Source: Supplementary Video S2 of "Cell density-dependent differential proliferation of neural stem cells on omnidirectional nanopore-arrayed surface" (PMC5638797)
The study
The authors make polystyrene culture dishes whose surface carries an array of nanopores (about 200 nm diameter, 500 nm deep, 500 nm centre to centre) and compare neural stem cells grown on them with cells on flat polystyrene. The cells come from the cortex of E14 Sprague-Dawley rat embryos. Both surfaces are oxygen plasma treated and coated with poly-D-lysine and laminin.

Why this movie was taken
It follows cells on the nanopore surface at clonal density (3.3 cells per µl, 1111 cells per cm²) with the mitogens EGF and FGF2; a companion movie shows the flat surface. Cells were expanded for 1 week, dissociated, seeded and left 24 h to attach; images were then taken every 10 min for 48 h (about 24 to 72 h after seeding). Single panel, transmitted light, no fluorescent marker; no clock or scale bar is visible in the first and last frames. The file repeats images: 1148 frames, about 288 distinct. The long dark streaks are not identified by the paper.

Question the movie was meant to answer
How do the cells behave over time on this surface, in number, position, shape and relation to one another?

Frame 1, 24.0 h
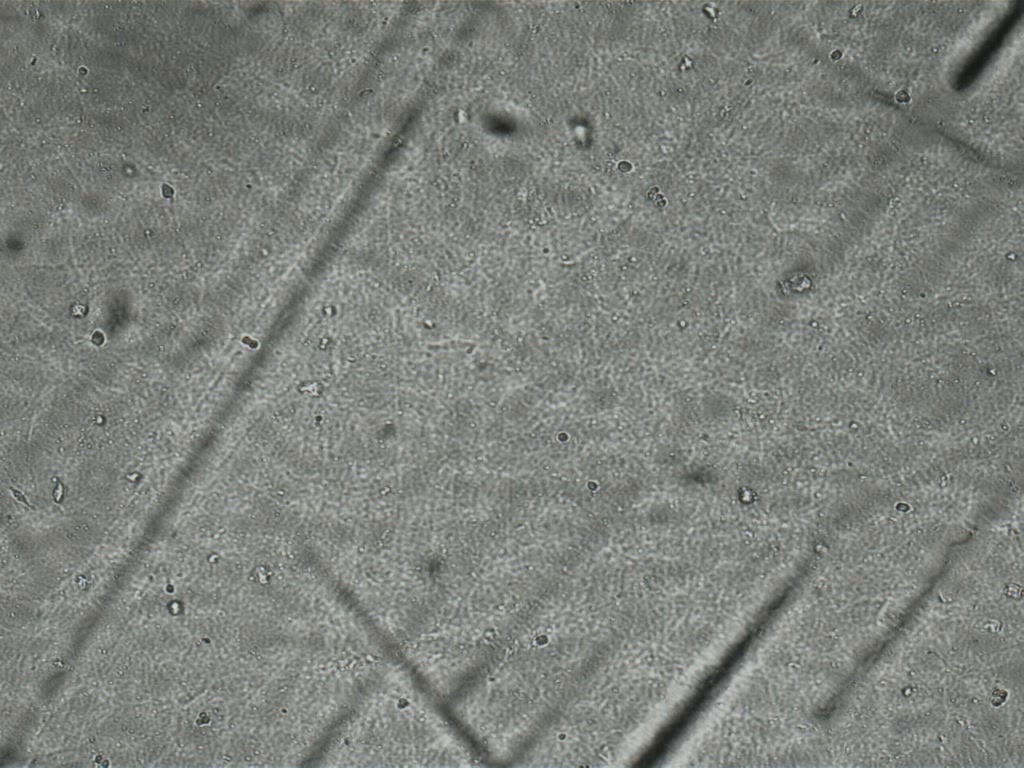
These are cortical neural stem and progenitor cells from E14 rat, expanded for a week, dissociated and seeded so sparsely that a cell's descendants should at first be traceable as a clone. EGF and FGF2 act through receptor tyrosine kinases and, as known from other work, keep such cells dividing and hold back differentiation. Poly-D-lysine binds the cells by charge, while laminin engages their integrins, giving the actin cytoskeleton something to pull on for spreading and crawling. The pores interrupt that substrate at a scale close to that of small integrin clusters, so they could alter grip, motility, or the balance between cell–surface and cell–cell adhesion. The movie tests this through where daughters go and whether cells disperse or gather.

At 24 h the population is sparse. Most cells are single, dark and rounded with a bright rim, so they are weakly spread; a thin, tapered cell at the left edge has begun to polarise. A two-lobed pair beside the long streak could be daughters of a recent division or two cells that met; one frame cannot tell. Bodies in the upper centre and at the lower right already show about four lobes, so a later colony need not descend from one cell seen here. The many small bodies with bright centres, including a lens-shaped one beside the tapered cell, look different from the dark cells and are probably dead cells or debris, so they should not be counted as living founders. No large colony exists yet.

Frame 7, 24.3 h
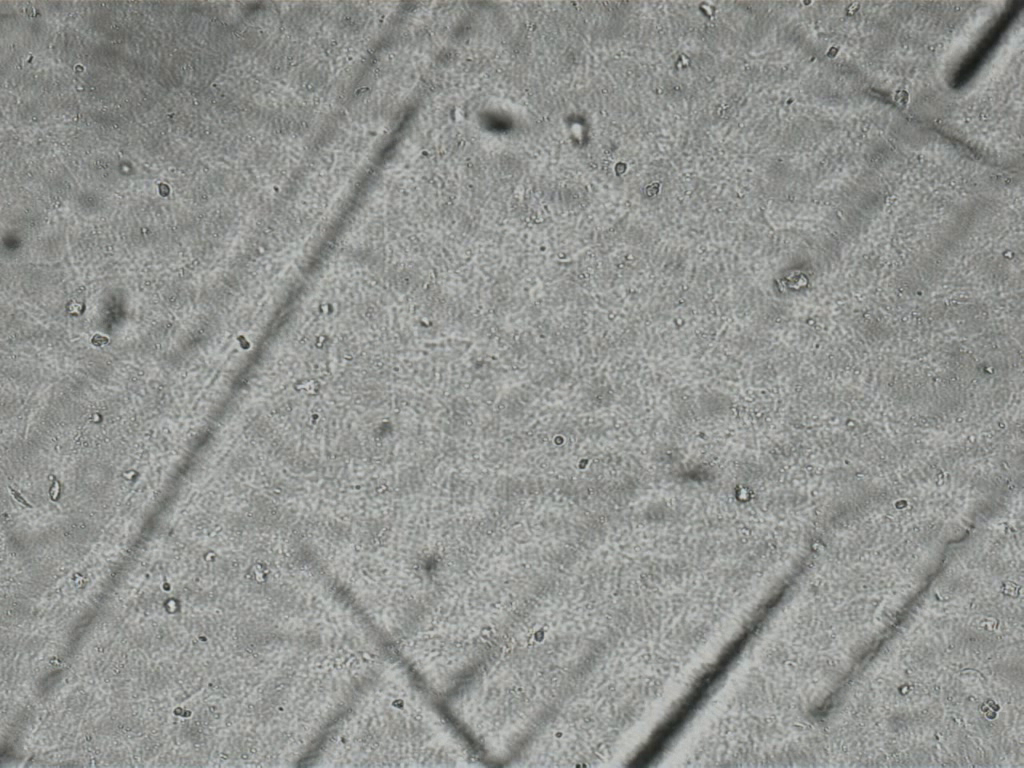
The cells are already motile, extending and retracting parts of their bodies within minutes, which suggests that laminin contacts are forming and turning over rather than anchoring them firmly. The clearest mover is the small cell near the centre: it elongates, slides sideways, then turns and ends much closer to its round neighbour, which barely moves. Because the path bends, a random search explains it as well as attraction, and the two have not touched. Its displacement exceeds the slight shift of the whole field.

Elsewhere, the rounded cell near the left edge becomes broader and irregular, the lobed body in the upper centre condenses into one compact outline, and a round cell beside it becomes angular. This is probably actin-driven protrusion and myosin contraction. The two-lobed pair by the long streak stays joined and only reorients, so its origin remains unresolved. I see no clear division or new colony, so the early activity is movement and shape change rather than growth in number.

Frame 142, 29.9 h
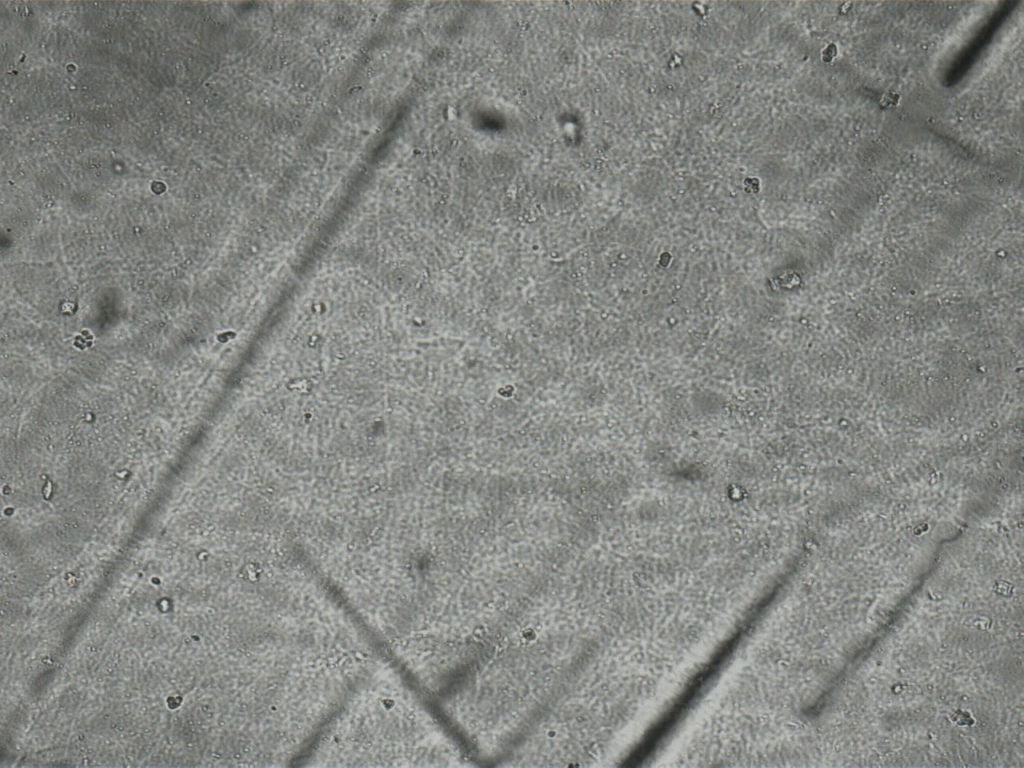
The cells are beginning to pair and cluster, by encounter and by division. The two central neighbours meet by 24.7 h and stay joined, changing between compact and lobed outlines while the pair moves as a unit. At the upper right, a two-lobed pair crawls in from the edge and joins a cell that had stayed nearly in place, at about 27.7 h. Random search could produce both meetings, but staying joined implies cell–cell adhesion, perhaps through cadherins; in optical-trap work neural progenitors held in contact for about 5 s stuck irreversibly, and removing calcium prevented it (PMC3367915).

Division is visible at the left edge. The tapered cell rounds up by 27.0 h, lengthens into a barrel at 27.2 h, and by 27.5 h is two angular bodies meeting at a narrow bridge. They crawl apart with only a thread between them at 28.0 h. That sequence is mitotic rounding followed by cytokinesis, as expected with EGF and FGF2 present, and here the daughters first separate.

The two bodies in the upper centre stay near their places until about 27 h, then travel several body lengths, and the round one becomes a four-lobed group. The rounded body near the left edge also becomes multi-lobed. Those lobes could be daughters that failed to separate, or blebbing.

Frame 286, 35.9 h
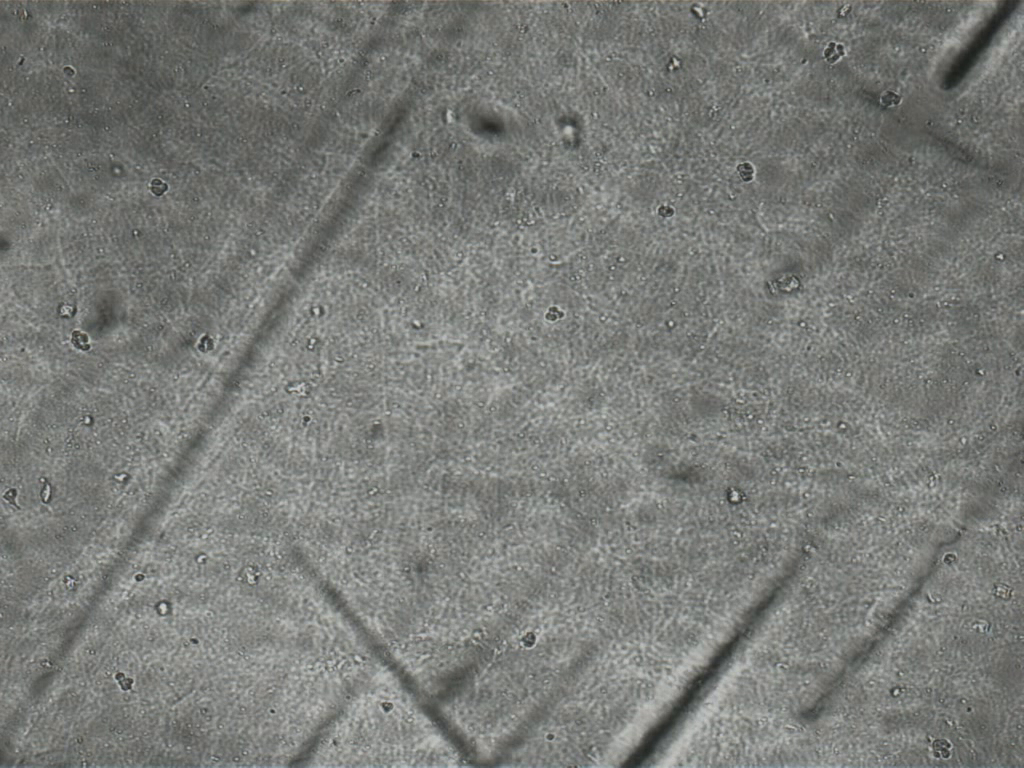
Clusters are now growing from inside as well as by encounter. The clearest case is the isolated round cell at upper left: it stays single until about 32 h, turns irregular, and by 33.9 h has internal boundaries and several lobes, although no neighbour has reached it. That favours division under EGF and FGF2 with the daughters staying attached. I cannot see cytokinesis in this one, so blebbing is not excluded, but lobes still present at 35.9 h, and an outline about 40% larger than in the first hours, make it less likely.

Adhesion does not stop migration. The central pair travels several body lengths within about 2 h, then nearly halts and ends with three lobes; the lower-left group makes a similar short run at about 33–34 h. A small cell also crosses the right-hand streak by about 30.5 h, so the streak is no barrier. Cells in each group seem to grip each other more durably than the surface, perhaps through cadherins while laminin contacts turn over. At the left edge, the sister cells that separated after division touch again from about 31 h and by 34 h form one angular unit, so daughters can part and then reunite.

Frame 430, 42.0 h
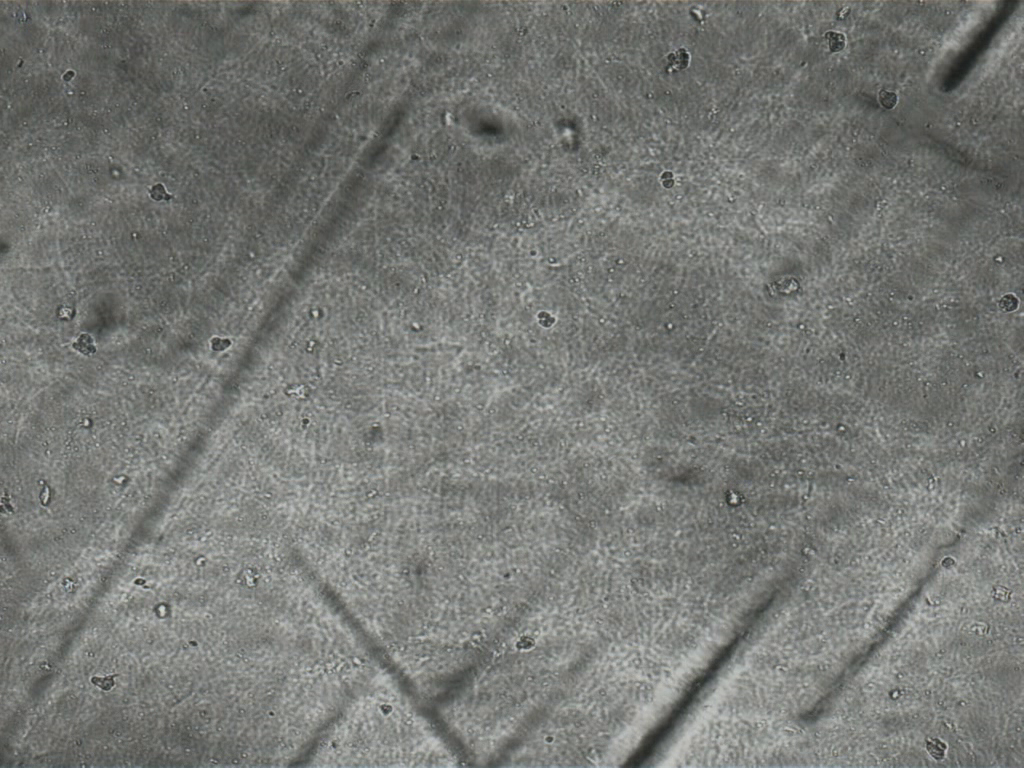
The groups now migrate as whole units, so cell–cell adhesion is outlasting the surface contacts that must turn over for travel. The clearest case is the multi-lobed group right of centre in the upper field: it hardly moves until about 38 h, covers roughly six body lengths by 41 h, then stops, still together. It passes a few body lengths from a two-lobed pair without joining it, which argues against strong attraction. That pair wanders back and forth with little net gain, consistent with random search. Another compact group enters from the right edge by 40 h, so cells gained in the field are not all births.

The upper-left group remains multicellular six hours on, weakening the blebbing explanation, and now extends a short protrusion. Near the upper-right streak, lobed groups become more compact with fainter internal boundaries, probably from cadherin adhesion and cortical actomyosin tension. The central trio nearly stalls. The isolated bright-centred bodies, including the lens-shaped one at the left edge, have neither moved nor changed outline, unlike the dark-bodied cells that crawl and form groups, so they are probably debris or dead cells and say nothing about quiescence.

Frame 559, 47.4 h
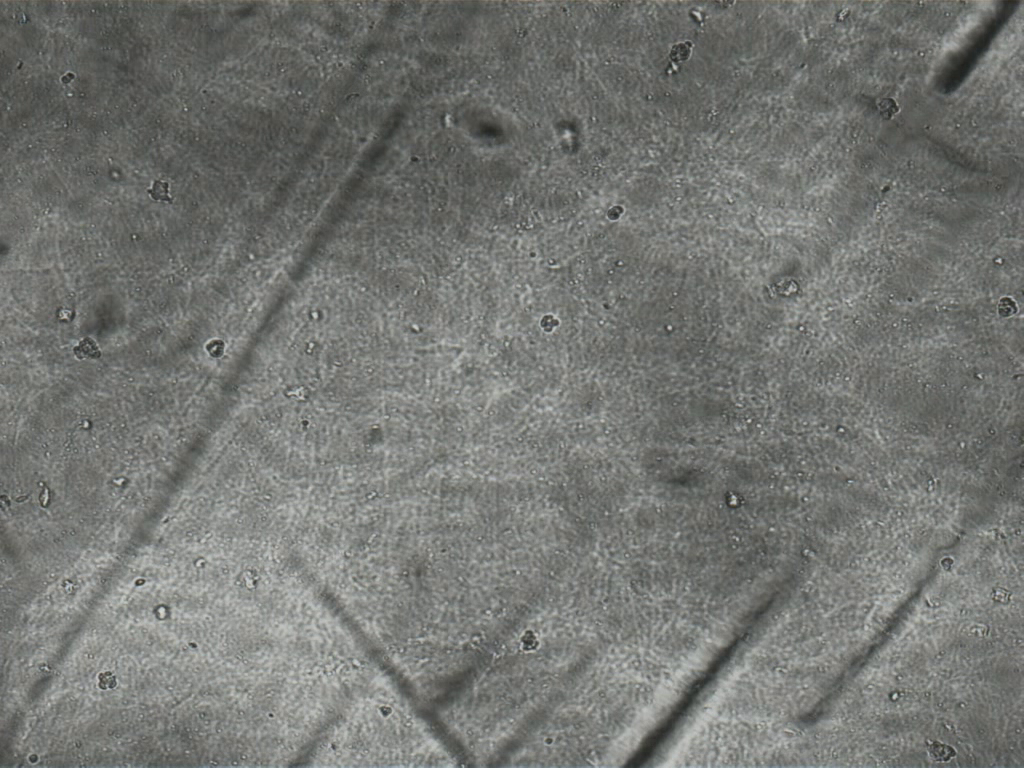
The clusters are mostly enlarging or rearranging in place now, with less long-distance travel. The central trio hardly moves, yet shows about four lobes by 47.4 h, and no neighbour reached it. The lower-left group starts with a protrusion, alternates between compact and lobed shapes, and ends as a rosette of four or five lobes. Division with daughters held together fits both cases, but rearrangement could also expose cells previously overlapped, and I see no cytokinesis. The repeated tightening and loosening probably reflects actomyosin tension acting on persistent cadherin contacts.

Motility has not stopped. The wandering upper pair drifts sideways, pauses, then runs more than two body lengths after 46.5 h, still joined and without meeting a neighbour. At the left edge, the reunited sisters stretch toward the bright lens-shaped body by 45.6 h, then draw back. Because that body is probably inert, this looks like probing of the surface and is not evidence of a failed cell–cell contact.

One group near the upper edge disappears from view soon after 42 h, probably by leaving. A small cell in the upper-left corner has become only two- or three-lobed, so growth rates probably differ between founders.

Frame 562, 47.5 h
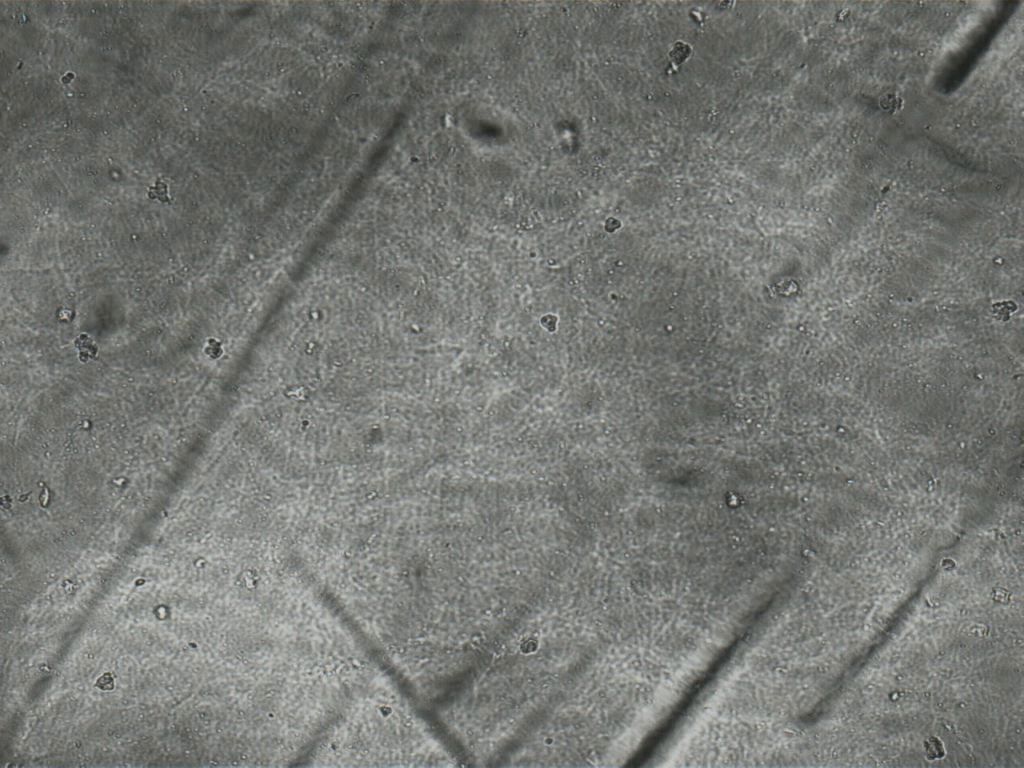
The groups are remodelling their shape within about one imaging interval, without gaining or losing cells that I can identify. The group beside the long streak goes from a compact outline to about four lobes, while the lower-left rosette and the central group do the opposite and tighten into smoother bodies. Because neighbours change in opposite directions and nearby particles stay equally sharp, focus drift is an unlikely cause. Cortical actomyosin tension probably rises and falls independently in each group, squeezing cells together or letting them bulge apart, while cell–cell contacts hold. Blebbing or cells rolling over one another could look similar.

This speed means a lobe count at one moment is not a cell count, so the lobes I used at 47.4 h as support for division are weak evidence.

Motility continues: the wandering upper pair shifts by most of a body length and compacts, still joined.

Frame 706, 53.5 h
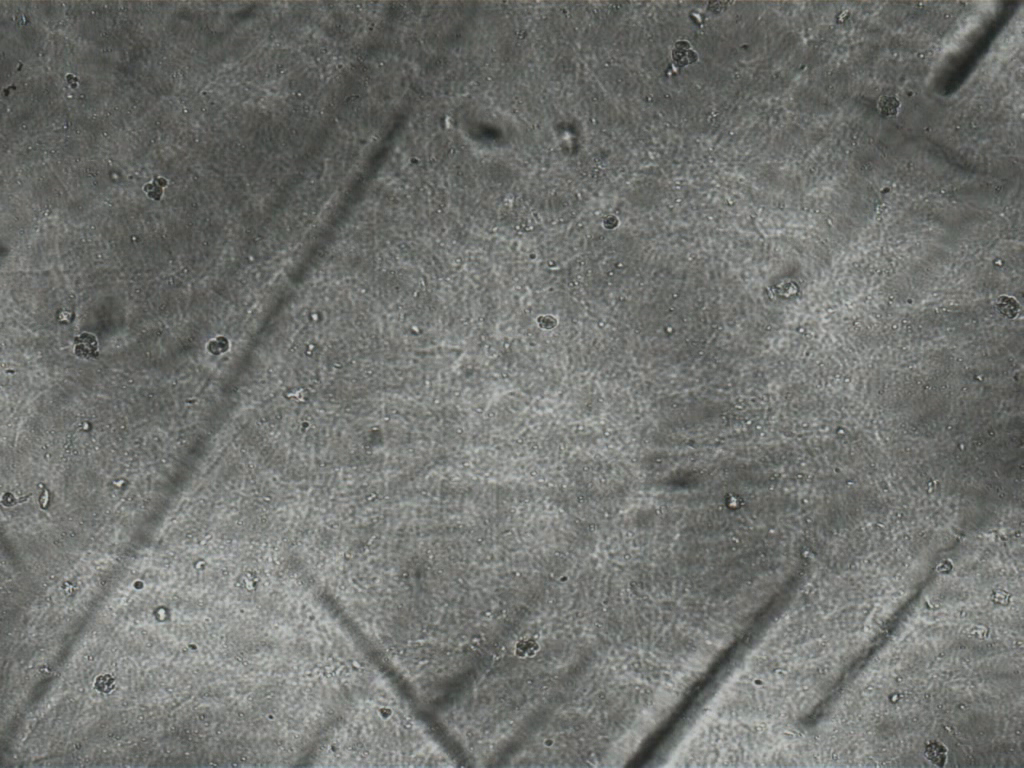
The cell groups have largely stopped travelling and are consolidating into rounded, three-dimensional-looking colonies. The groups at the upper right, right edge and lower right have drawn into rounder outlines, and the central group shifts between oval and lobed before ending as a smooth oval. Cadherin contacts backed by cortical tension probably let cells maximise contact with each other rather than spread on laminin, as in early neurospheres known from other work.

Tightening is not universal: the upper-left group opens into distinct round lobes, and the group by the long streak spreads to a triangle for a few hours, then rounds up nearly in place. The wandering pair still moves, but back and forth over about a body length with almost no net gain, so its surface contacts still turn over.

The upper-edge group looks broader, consistent with proliferation, though flattening could contribute and no division is resolved. I see no groups merge. At the left edge, the small group of reunited sisters extends a thin process along the surface, drawing it in and putting it out again within the interval; such processes are rare here.

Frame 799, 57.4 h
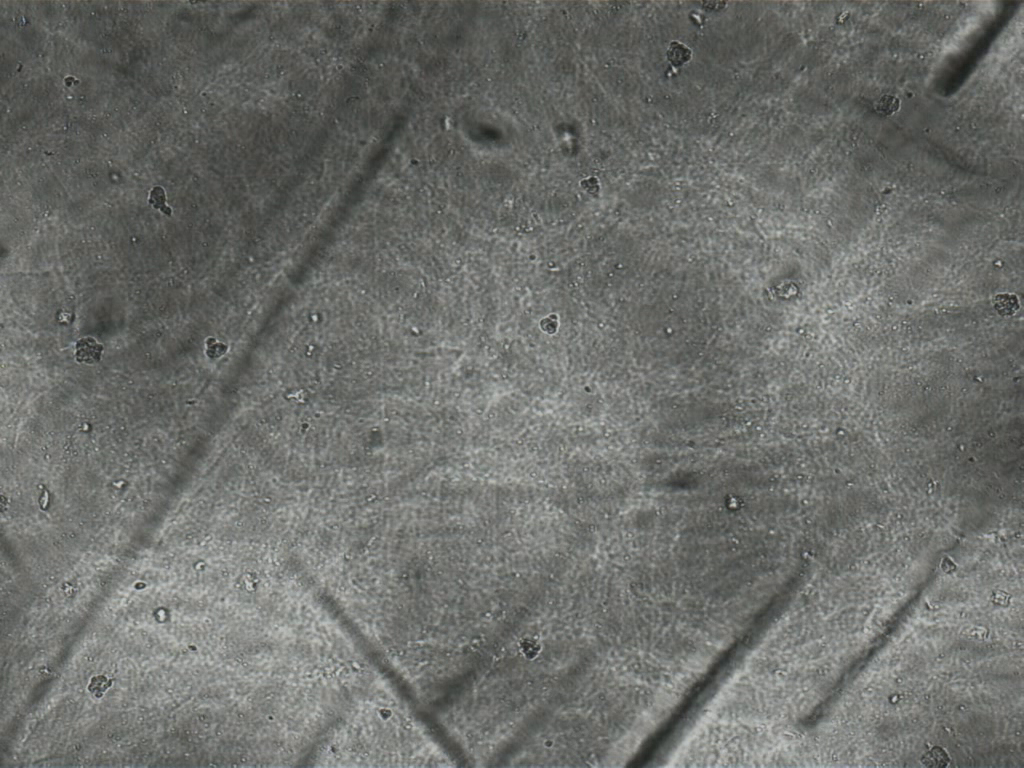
The groups stay coherent but keep changing shape, so the rounding described at 53.5 h was reversible and not steady consolidation. The upper-left group shows this best: its separate lobes pull into one tapered body by 55.5 h, then lengthen with a tail that ends as a rounded knob. Its cells probably tightened their cadherin contacts while one end crawled on laminin, though a single cell edging outward could look the same. The central oval opens into lobes again, and the left group becomes more angular almost in place.

The wandering pair moves one way until about 56.1 h, reverses, and by 57.4 h has run a few body lengths from its turning point. It now looks like at least three lobes with no neighbour joining, which fits division with daughters retained, but no cytokinesis is resolved.

At the left edge, the small group shortens its process, rounds up and withdraws almost out of view. The bright lens-shaped body it had reached toward does not change, so the withdrawal shows renewed crawling and does not test adhesion between cells.

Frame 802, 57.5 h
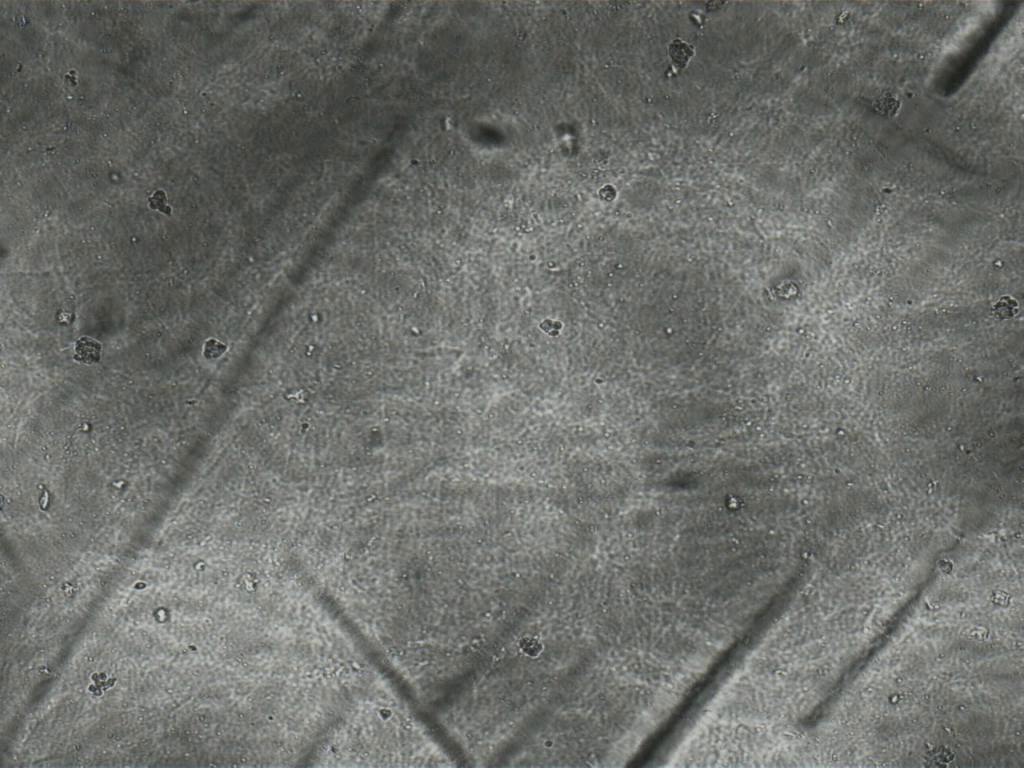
The wandering group is travelling and contracting at once: within about one imaging interval it moves roughly a body length and its three lobes draw into a nearly smooth, round body. Probably its trailing laminin contacts let go while cortical actomyosin pulled the cells together. Since no cell visibly leaves, the three lobes I took at 57.4 h as fitting division are weak evidence, because they can vanish within minutes.

The central group does the reverse, opening from a compact outline into about three lobes almost in place, so shape change does not require travel. The upper-left group shortens as its far end draws toward the knobbed end, which stays put, suggesting that the knob holds the surface while the rest contracts. The group by the long streak tightens into an angular body.

Near the right-hand streak, a triangular cell rounds up. That could be loss of spreading or entry into mitosis; I see no division.

